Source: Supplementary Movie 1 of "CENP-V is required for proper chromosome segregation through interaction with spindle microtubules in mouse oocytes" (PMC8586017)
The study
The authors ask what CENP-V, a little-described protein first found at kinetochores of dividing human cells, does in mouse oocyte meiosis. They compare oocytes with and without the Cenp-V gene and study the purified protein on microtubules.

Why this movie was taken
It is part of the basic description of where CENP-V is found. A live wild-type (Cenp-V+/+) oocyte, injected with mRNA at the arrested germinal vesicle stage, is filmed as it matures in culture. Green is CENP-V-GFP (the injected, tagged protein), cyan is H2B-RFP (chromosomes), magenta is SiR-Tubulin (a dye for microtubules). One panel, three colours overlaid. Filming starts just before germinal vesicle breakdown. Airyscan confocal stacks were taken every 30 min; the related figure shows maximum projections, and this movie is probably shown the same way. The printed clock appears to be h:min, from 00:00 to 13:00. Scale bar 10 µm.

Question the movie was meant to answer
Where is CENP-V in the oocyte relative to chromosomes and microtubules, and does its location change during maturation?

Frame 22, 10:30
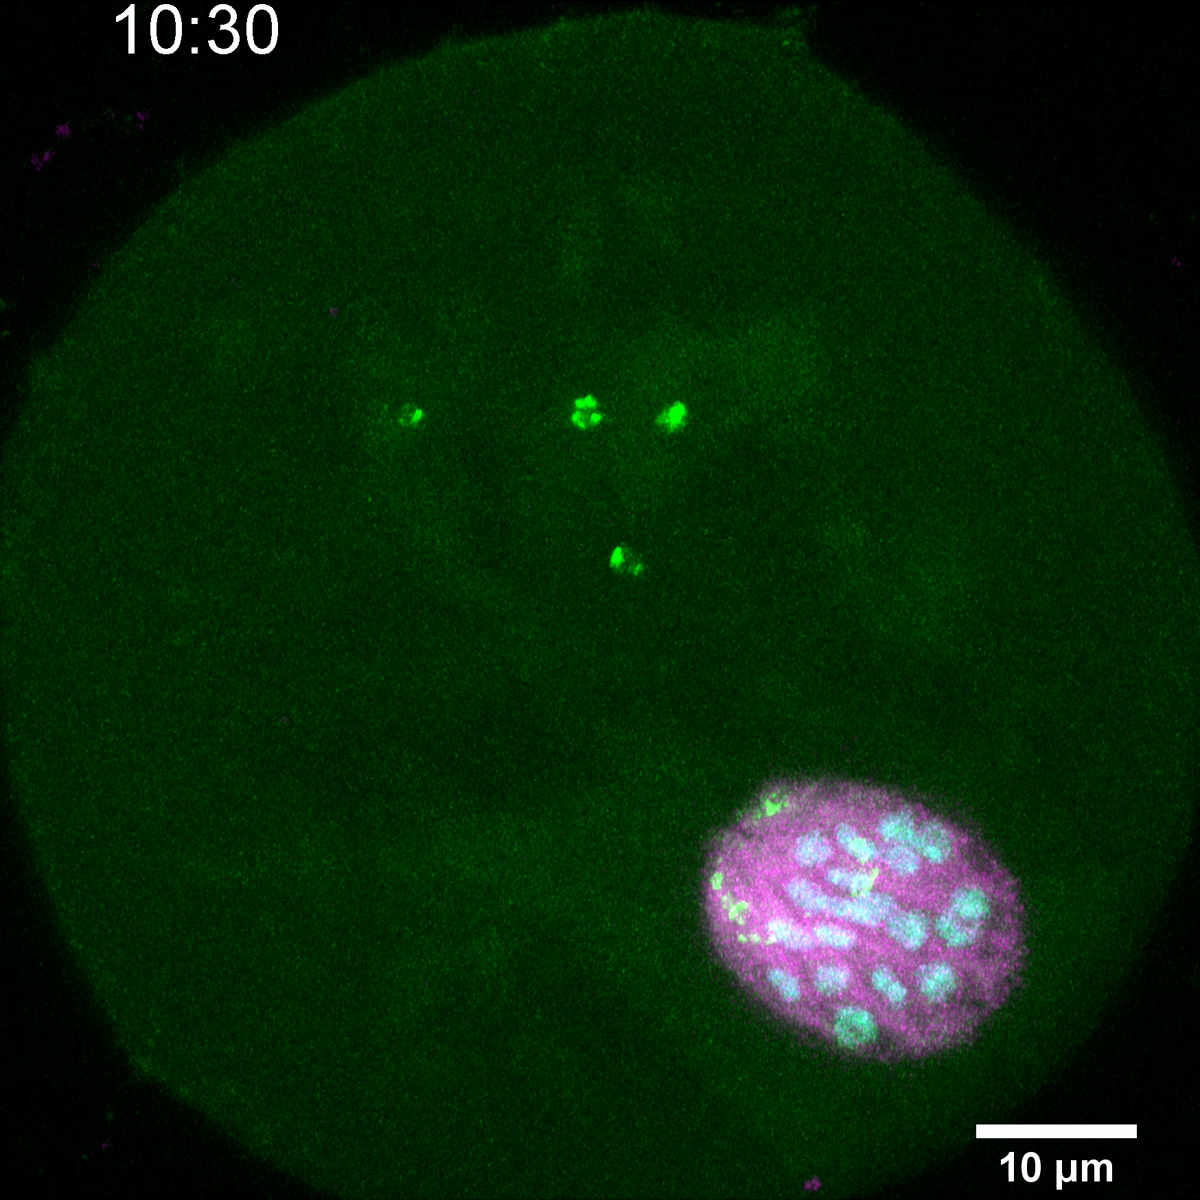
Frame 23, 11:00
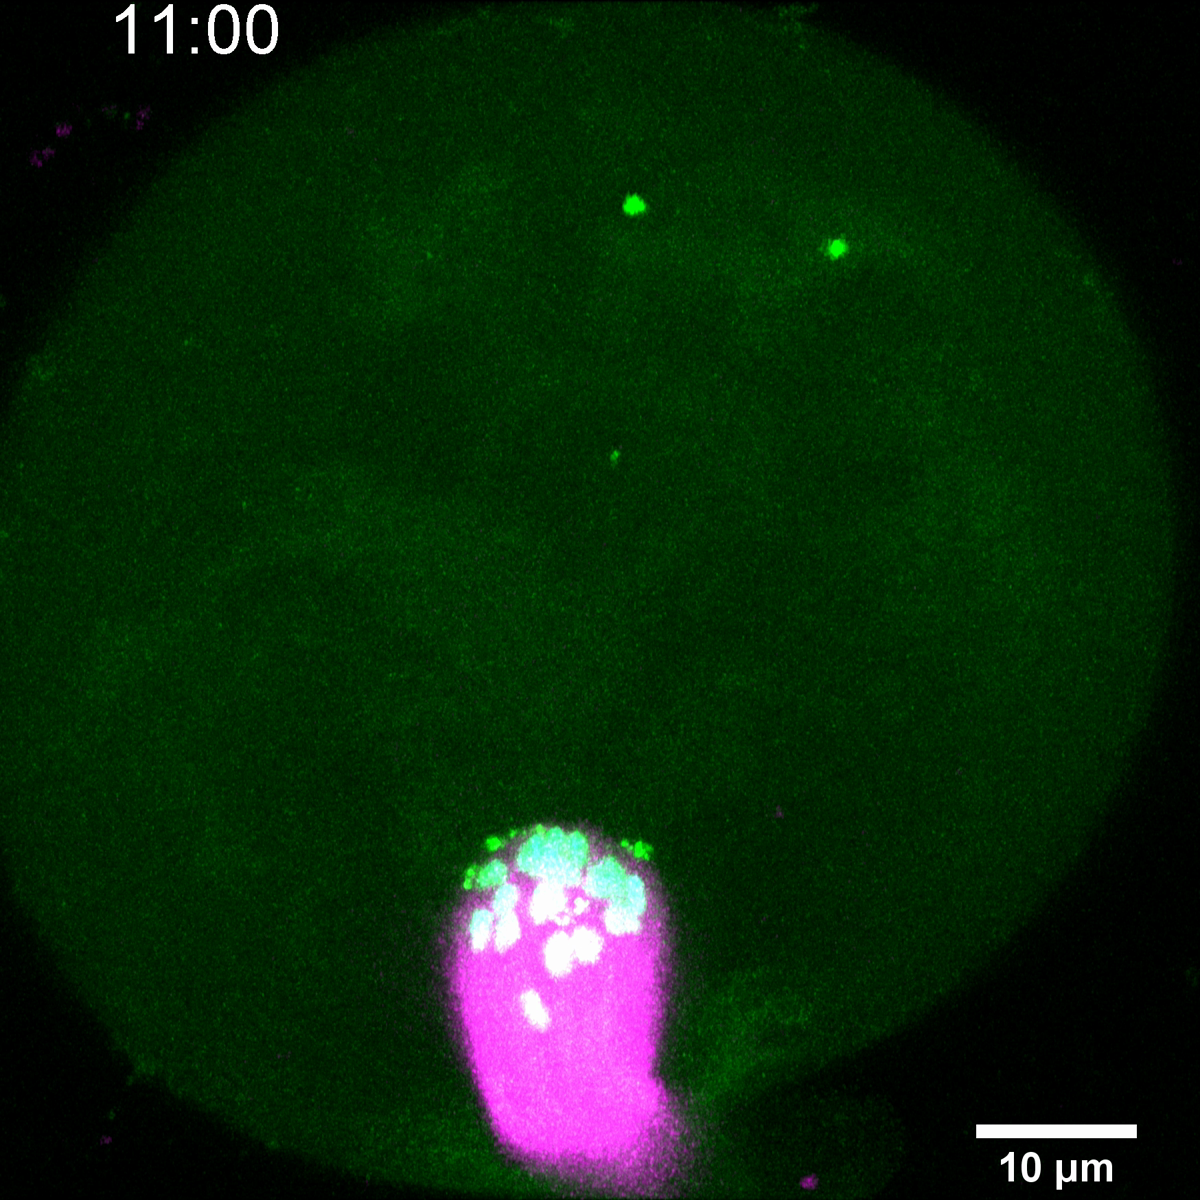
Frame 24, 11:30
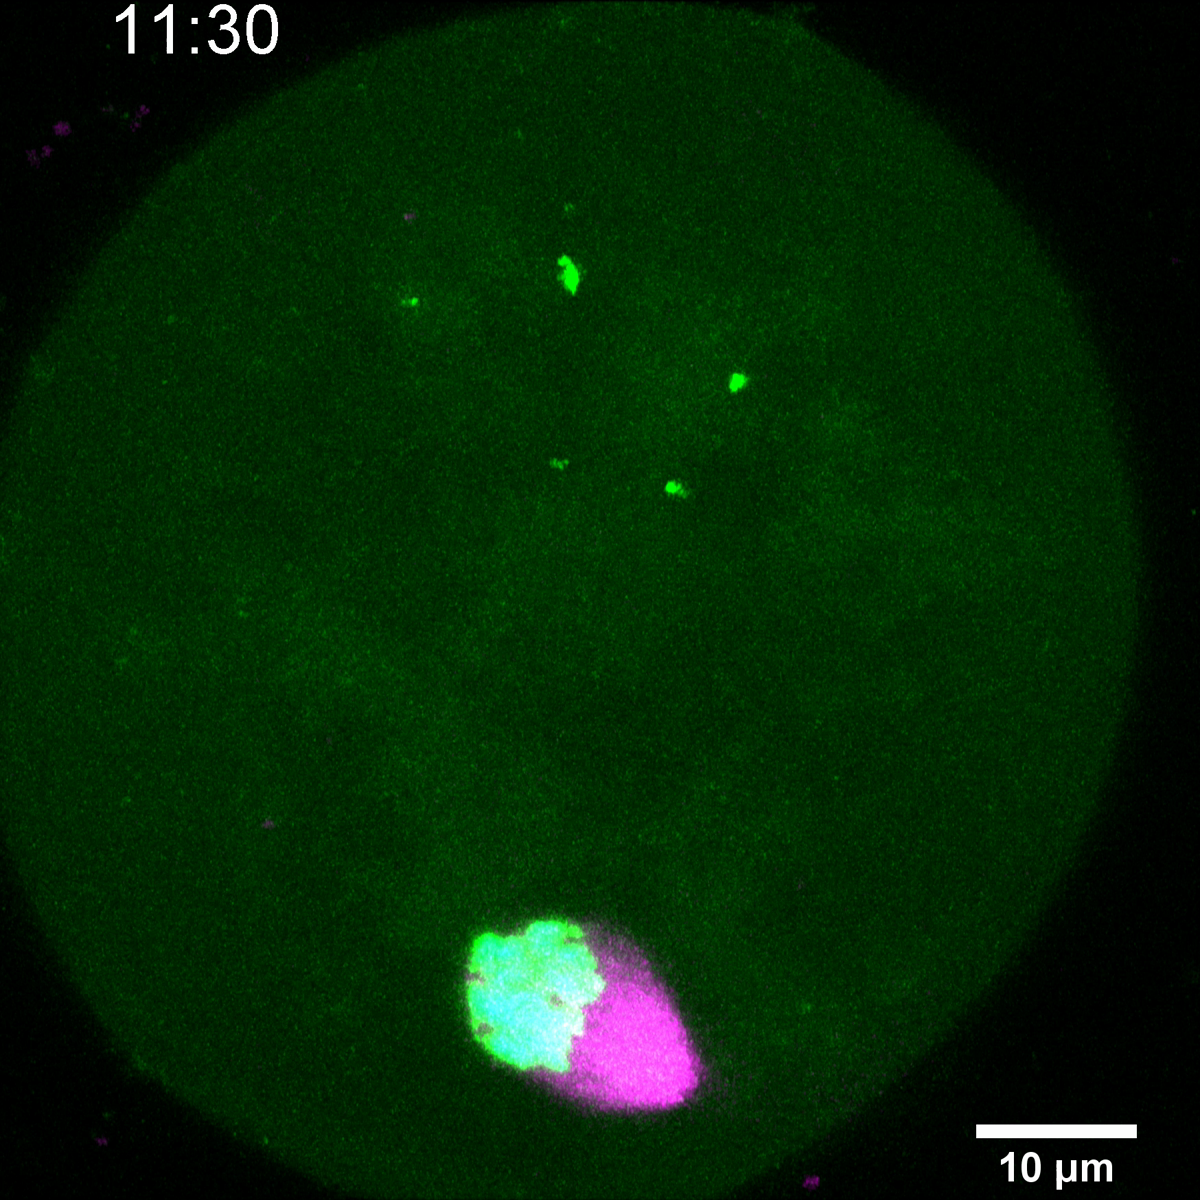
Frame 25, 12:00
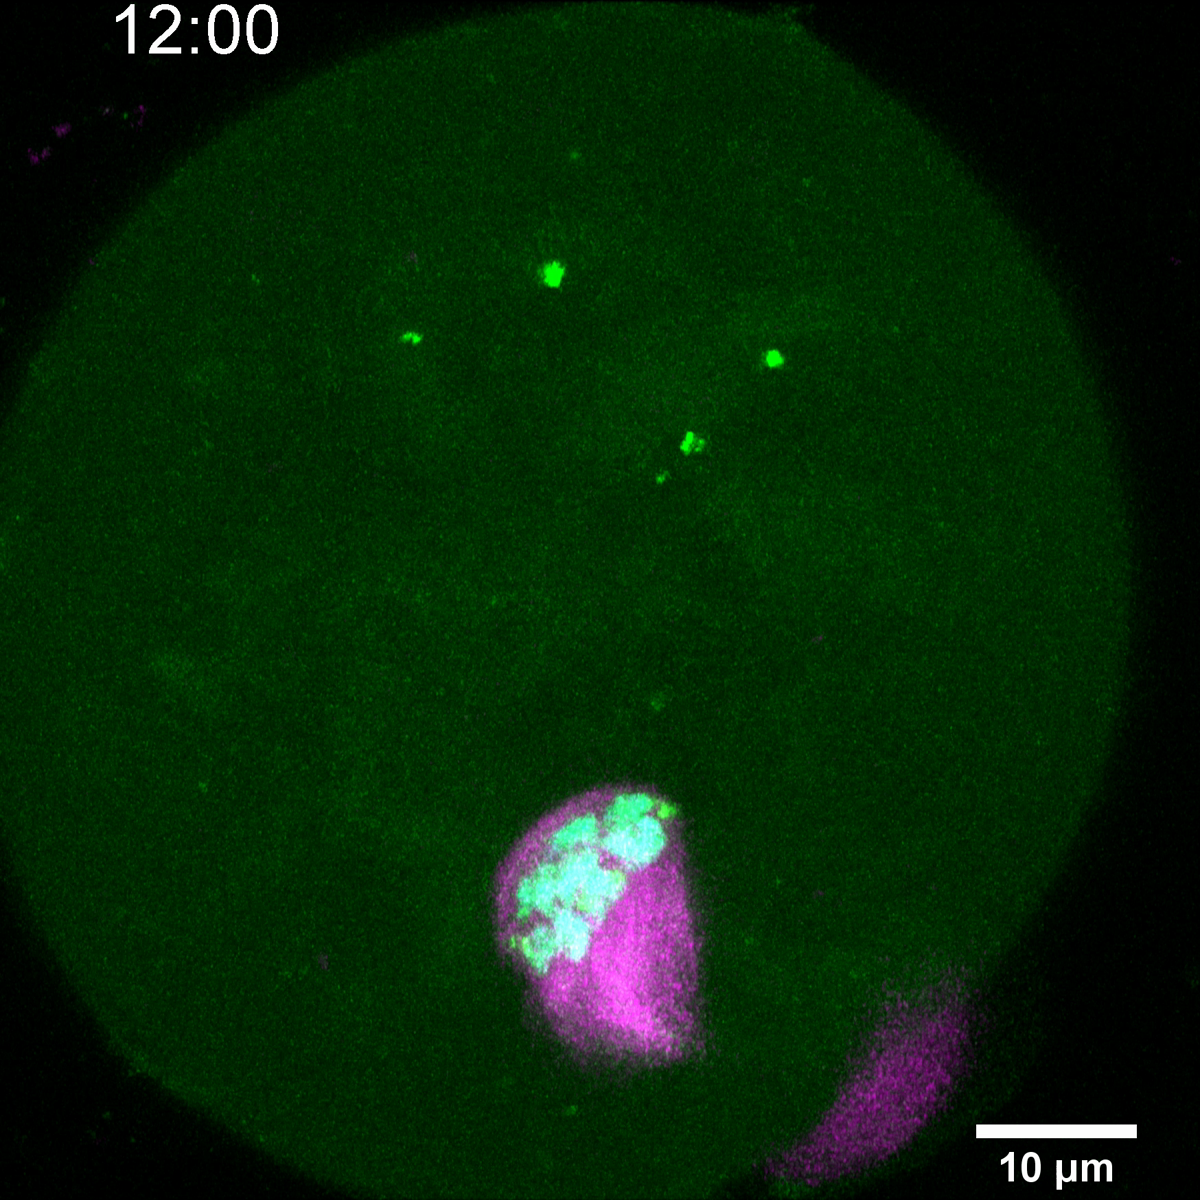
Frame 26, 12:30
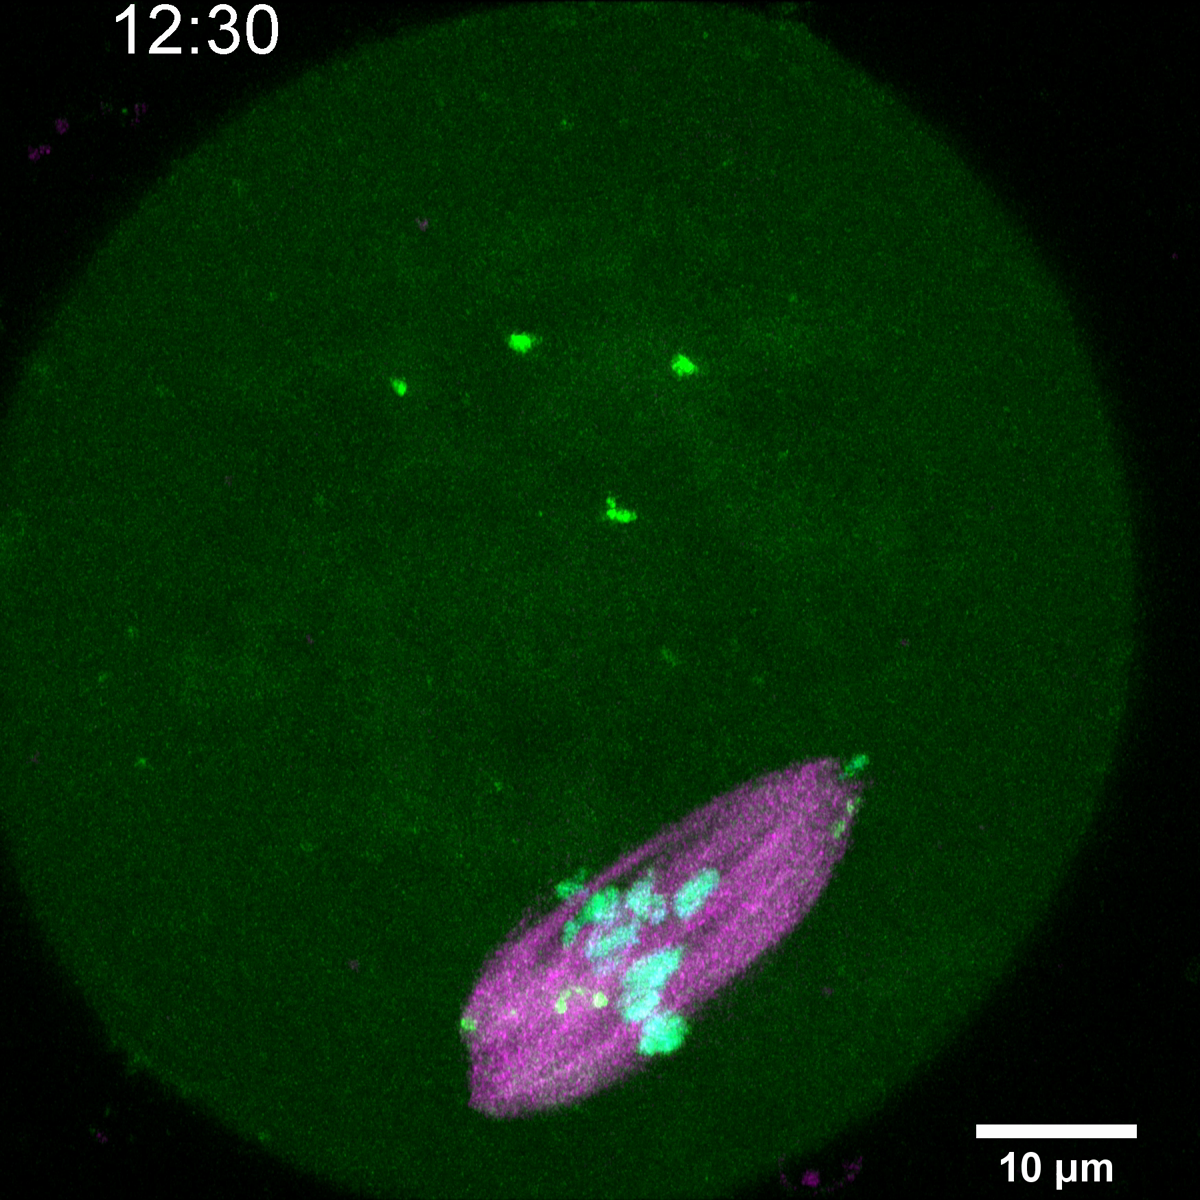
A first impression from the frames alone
CENP-V-GFP seems to reload transiently onto chromosomes in late anaphase or telophase I, mirroring its high level in the germinal vesicle. Seen: CENP-V-GFP is modest on bivalents from 00:30 to 10:30. The chromosome mass then becomes very bright at 11:30, with a rim dominated by CENP-V-GFP over H2B, and it drops back by 12:00 as the chromosomes loosen. The only comparably strong chromatin coating is at 00:00. Known: Cdk1 activity is low in the germinal vesicle, falls at anaphase I and recovers for meiosis II. Inference: CENP-V may bind chromatin strongly only when Cdk1 is low, as a cell-cycle switch between chromatin and spindle. The notes treated this moment mainly as a clipping problem. Chromosome crowding, clipping and rotation toward the objective could give part of the brightening, though crowding should raise H2B equally.

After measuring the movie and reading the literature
CENP-V brightens on chromosomes as they separate
In the one filmed mouse egg that could be measured, the tagged protein CENP-V became at least about 1.5 times brighter on the chromosomes kept in the egg as they separated in the first meiotic division, and returned to its earlier level within 90 minutes.

What is missing comes first: one oocyte, clipped display data, no endogenous staining at anaphase and no test of Cdk1. The claim is therefore limited to 1 of 1 measurable oocyte, over three frames, for the chromosomes that stay in the egg.

The paper describes CENP-V as coating chromosomes early and then sitting mainly on the spindle. The first reader saw the chromosomes flare green at the end of meiosis I. Because magenta is equal red and blue, the overlay can be unmixed: away from chromosomes blue equals red, blue minus red gives H2B, and the remaining green gives CENP-V.

Crowded or compacted chromosomes would brighten in both colours, and H2B does rise, to a median of 83-100 at 11:30. I therefore compared CENP-V at equal H2B. For moderately bright pixels CENP-V is 116-121 at 10:30, at least 187-195 at 11:00, at least 190-204 at 11:30, 156 to at least 166 at 12:00, and 111-121 at 12:30. More CENP-V per histone signal is what loading predicts and compaction does not. The densest pixels are clipped and give only a weak bound, and some low-H2B pixels at 11:30 are edges.

Over the same frames the spindle's CENP-V falls from 61 to 40 units above cytoplasm, and to 29 by 12:00, although the tubulin dye brightens, and the cytoplasm changes smoothly. Gain, depth or expression would not move neighbours in opposite directions. The spindle does not regain its CENP-V by 13:00, however, so a reversible swap is not shown, and transfer from the spindle is only inferred.

Two details need correction: the return is complete at 12:30, and the green rim at 11:30 is inflated by clipping.

The source paper prints what looks like the same oocyte in Supplementary Fig. 2b. Its 11 h panel shows chromosomes saturated over a dim spindle, unlike 9 and 13 h. The text found does not remark on it. The rescue movie is saturated, so no replicate exists here.

The interpretation is partly supported: the chromosomal gain is seen, the Cdk1 switch is untested. Timing agrees with Cdk1 inactivation in oocytes, and RepoMan loading when Cdk1 falls is an established parallel. What is new is a case of that kind for CENP-V, which is reported to go to the mid-zone in HeLa. Unclipped stacks from the 12 oocytes already filmed would decide it.

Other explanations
1. Compaction or crowding (about 10% as the main cause; contributes at 11:30). For: H2B median rises to 83-100. Against: the gain remains at matched H2B, and most chromosomes at 11:00 are still distinguishable. Residual doubt: the densest pixels (H over 85) are clipped.

2. Clipping/display (under 5% for the rise, about 85% for the look of the rim). Clipping hides the size of a rise and does not make one; at 12:00 in the H 40-55 bin fewer than half the pixels are clipped and V is still 156 against 116.

3. Edge blur: green from a very bright mass spreading into low-H2B pixels (about 10% as a main cause at 11:30). Against: the rise is also seen at H 70-85 (125 to at least 174-176). The bright mass itself would still need high V.

4. Depth, rotation, focus (about 5%). The spindle is seen end-on at 10:30 and moves later. Against: spindle green falls as chromosome green rises.

5. Rising expression from injected mRNA. It explains V 93 to 130 through metaphase I, not a rise and return in 2 h. Rejected.

6. Overexpressed basic tagged protein (pI 9.8) sticking to chromatin. Not excluded: endogenous staining skips anaphase (Supp. Fig. 2a). This would make the event real but of doubtful function.

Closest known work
PMC4703885 (opened, passages): nearest. RepoMan gains bulk chromosome binding in early anaphase when Cdk1 falls, in mitotic cells, with inhibitors and mutants. Same: chromosome gain at anaphase. Differs: other protein, mitosis, mechanism tested; here none is.
PMC3480639 (opened, abstract passage): dephosphorylated Repo-Man goes to chromatin at anaphase onset.
PMC6168559 (opened, passages): Cdk1 inactivation around anaphase I in mouse oocytes; no CENP-V in the passages read.
PMC8586017 (source, opened): the same event visible in Supp. Fig. 2b, not described.
PMC7438335 (BAF; not opened, abstract only): chromatin binding lost by phosphorylation and restored at exit.
HeLa CENP-V moving to the anaphase mid-zone is known here only through the source paper.
Left as new: the measured, transient anaphase I gain of CENP-V-GFP on oocyte chromosomes, in one oocyte.

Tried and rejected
Colour thresholding without unmixing mixes H2B into green. Movie 4 as replicate: green saturated; at 15:30 the gap between the masses reads G about 206-220, with no clear bright mid-zone, but no ratio is usable. Movie 2 as an H2B-only compaction control: plate mean 167-182 before, separated masses 159-186 at 10:30, no evident H2B jump, but the fixed threshold set by the scale bar and low resolution make this weak; not relied on. Supp. Fig. 2b across panels: looks separately scaled, so only within-panel contrast was used. CENP-V literature searches gave no direct match.

